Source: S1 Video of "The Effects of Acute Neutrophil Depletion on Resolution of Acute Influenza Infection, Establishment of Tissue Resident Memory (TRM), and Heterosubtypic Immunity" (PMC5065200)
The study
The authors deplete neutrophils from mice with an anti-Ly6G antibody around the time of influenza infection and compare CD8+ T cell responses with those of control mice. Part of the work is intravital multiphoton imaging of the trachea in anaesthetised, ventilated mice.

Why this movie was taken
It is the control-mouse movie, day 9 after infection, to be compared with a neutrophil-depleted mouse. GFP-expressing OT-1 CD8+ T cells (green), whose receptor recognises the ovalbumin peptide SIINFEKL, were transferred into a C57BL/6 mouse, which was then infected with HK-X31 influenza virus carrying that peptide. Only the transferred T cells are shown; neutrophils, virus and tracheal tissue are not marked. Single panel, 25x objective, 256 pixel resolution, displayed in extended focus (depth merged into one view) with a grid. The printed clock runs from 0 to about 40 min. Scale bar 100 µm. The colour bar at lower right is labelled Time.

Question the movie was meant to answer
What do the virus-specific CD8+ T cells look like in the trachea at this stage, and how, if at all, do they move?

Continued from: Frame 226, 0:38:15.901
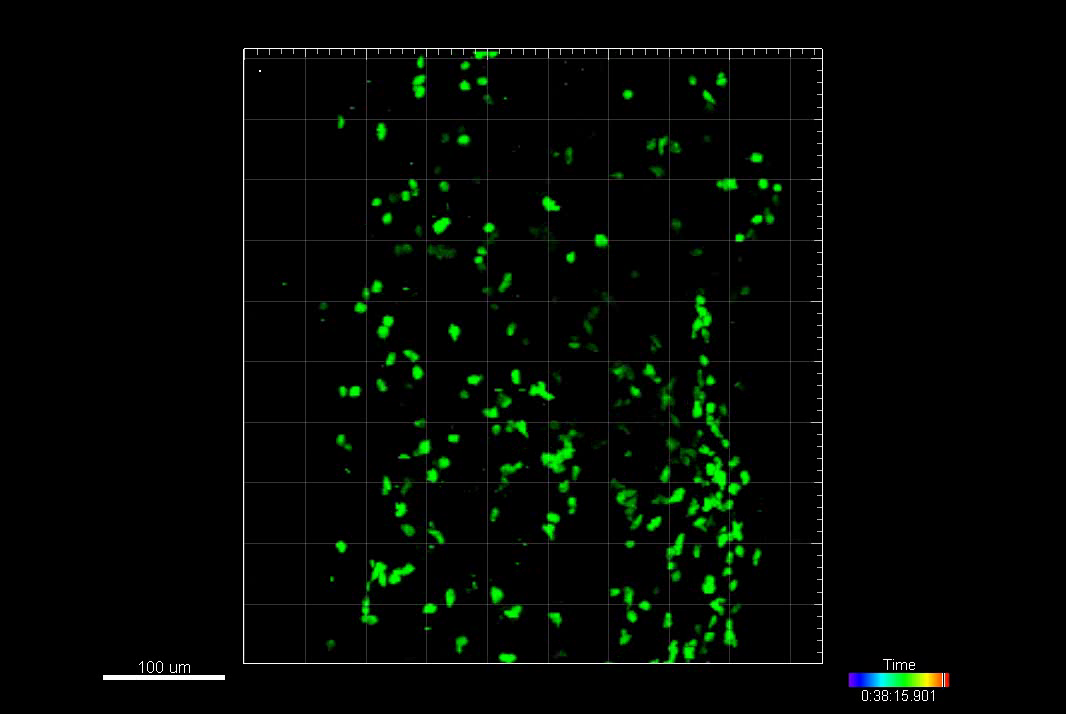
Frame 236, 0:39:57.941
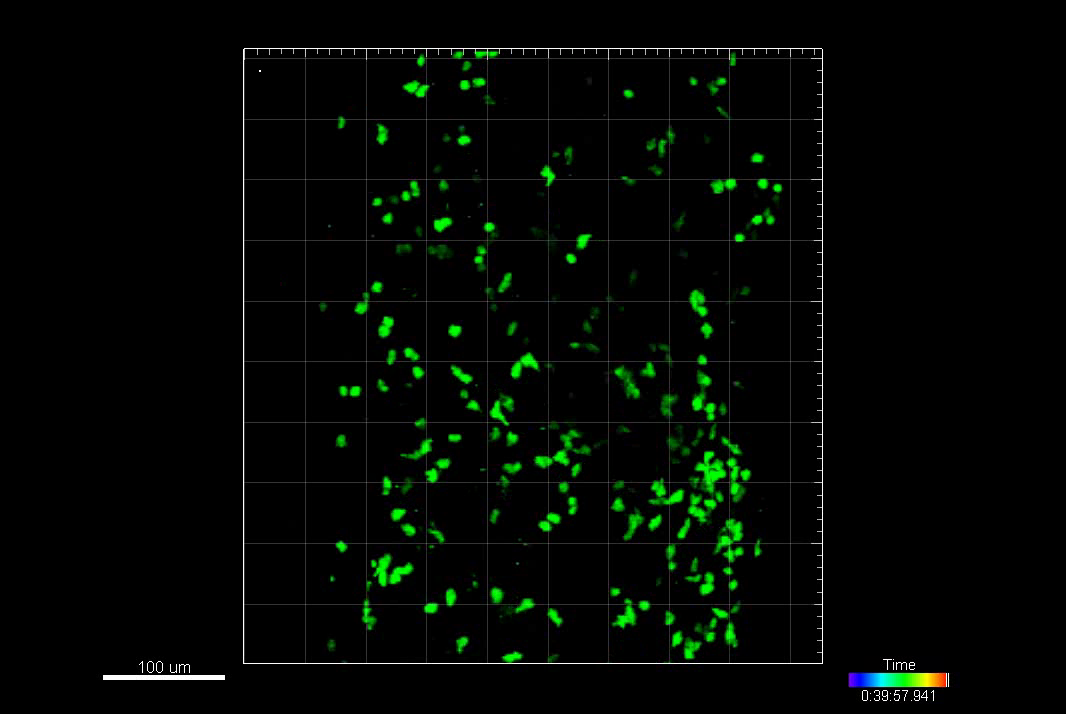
The OT-1 cells end the movie as they have behaved throughout: a minority crawl in bursts while most hold position. In the central group, the branching mass lasts over a minute, then opens into smaller bodies, again as a temporary meeting. At its upper edge, a lobed cell narrows into a rod, probably travels about 25 µm (near 15 µm/min) and touches a neighbour that barely moves, as when one leading edge replaces competing protrusions. In the sparse field above, two solo cells advance about 24 and 15 µm, so bursts need no labelled partner.

Gaps open in the dense right-hand file while its cells stay on axis, consistent with a tissue track; lower in that group, bodies pack into a star-shaped cluster. Of the slanted rods, one keeps its place while the other's outline merges with hazier neighbours, so contact is again exchanged, and slow probing, confinement and retention all remain possible for the cell that stays.

Compact cells along the left and upper right edges scarcely move. The movie therefore shows uneven, intermittent motility with neutrophils present; their contribution needs the depleted mouse.

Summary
After priming and expansion, virus-specific CD8+ T cells are known to enter infected airway mucosa and crawl by actin-driven protrusion and rear contraction, searching for peptide-bearing cells. In this day 9 trachea, recruitment had already happened: probably a couple of hundred OT-1 cells occupied the field at 0:00, most densely toward the lower right, and the uneven distribution persisted to 39:57. Most cells held position or changed shape locally: over about 3.5 minutes roughly 60% shifted less than 5 µm. A minority crawled in bursts of roughly 4 to 15 µm/min, then paused or turned back. One cell in the upper left shuttled along the same 27 µm path from about 3 to 19 min, and a solo cell between the groups shuttled over about 30 µm until about 34 min.

Cells in the central and lower-right groups met, packed and parted within minutes (loosening at 18:42, regrouping at 21:15, packing at 28:54, opening by 39:57). These contacts may be overlaps in merged depth. Visible GFP+ area fell by about a third, mostly in the first 15 min; unmoving cells lost about 20%, so fading and depth shift explain part of it and egress cannot be judged. Killing, division and antigen contact could not be established, because targets were unmarked.

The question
The OT-1 cells are mostly compact, about 10 µm across, with a changing minority stretched to 20–30 µm or lobed; some longer profiles proved to be two or more cells. Their movement is uneven and stop-and-go: short reversible steps, occasional bursts, and many cells that scarcely move. In other work in the same organ, infectious virus was cleared by day 9, T cells then moved actively without going far, and blocking peptide–MHC raised their speed, so lingering antigen is a plausible restraint (PMC5028057). The movie answers appearance and general motility clearly, but quantitative motility only partly: a new image comes only every 51 seconds, and merged depth and crowding limit tracking. Comparing 0:00, 9:21, 21:15, 28:54 and 39:57 shows the stationary and rearranging cells; the intervals ending at 16:09, 28:54 and 39:57 show bursts and pauses best. In the companion neutrophil-depleted movie, cells shifted further over a similar time (median about 8 µm, against 3 µm here), but with one mouse each this may be variation between animals; tracked cells from several mice are needed.

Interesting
1. Compact cells along the left and upper right edges keep nearly the same positions for 40 minutes while others crawl. They could be antigen-arrested, adherent early resident memory cells, or dying. The stillness is clear; its cause is unknown. Test with Nur77 reporter signal, a death dye, CD69/CD103 staining, and MHC-I or integrin blockade.

2. Cells in the dense right-hand group form a file whose axis outlasts changes in spacing (clearest from 34:00 to 39:57), and a second, roughly parallel file assembles along the lower left edge by about 16 min. A vessel, collagen fibre or tissue gap could guide them. I am moderately sure of the alignment, unsure of guidance. Test with second-harmonic collagen imaging, a vessel dye and 3D tracking.

3. Short dashes are frequent low in the field at 0:00, fewer at 9:21 and nearly gone by 39:57. They could be cells in blood or airway fluid, with flow or supply falling, or settling tissue motion. The decline is fairly clear; its origin is not. Test with intravascular anti-CD45, a vessel dye and faster line scans.

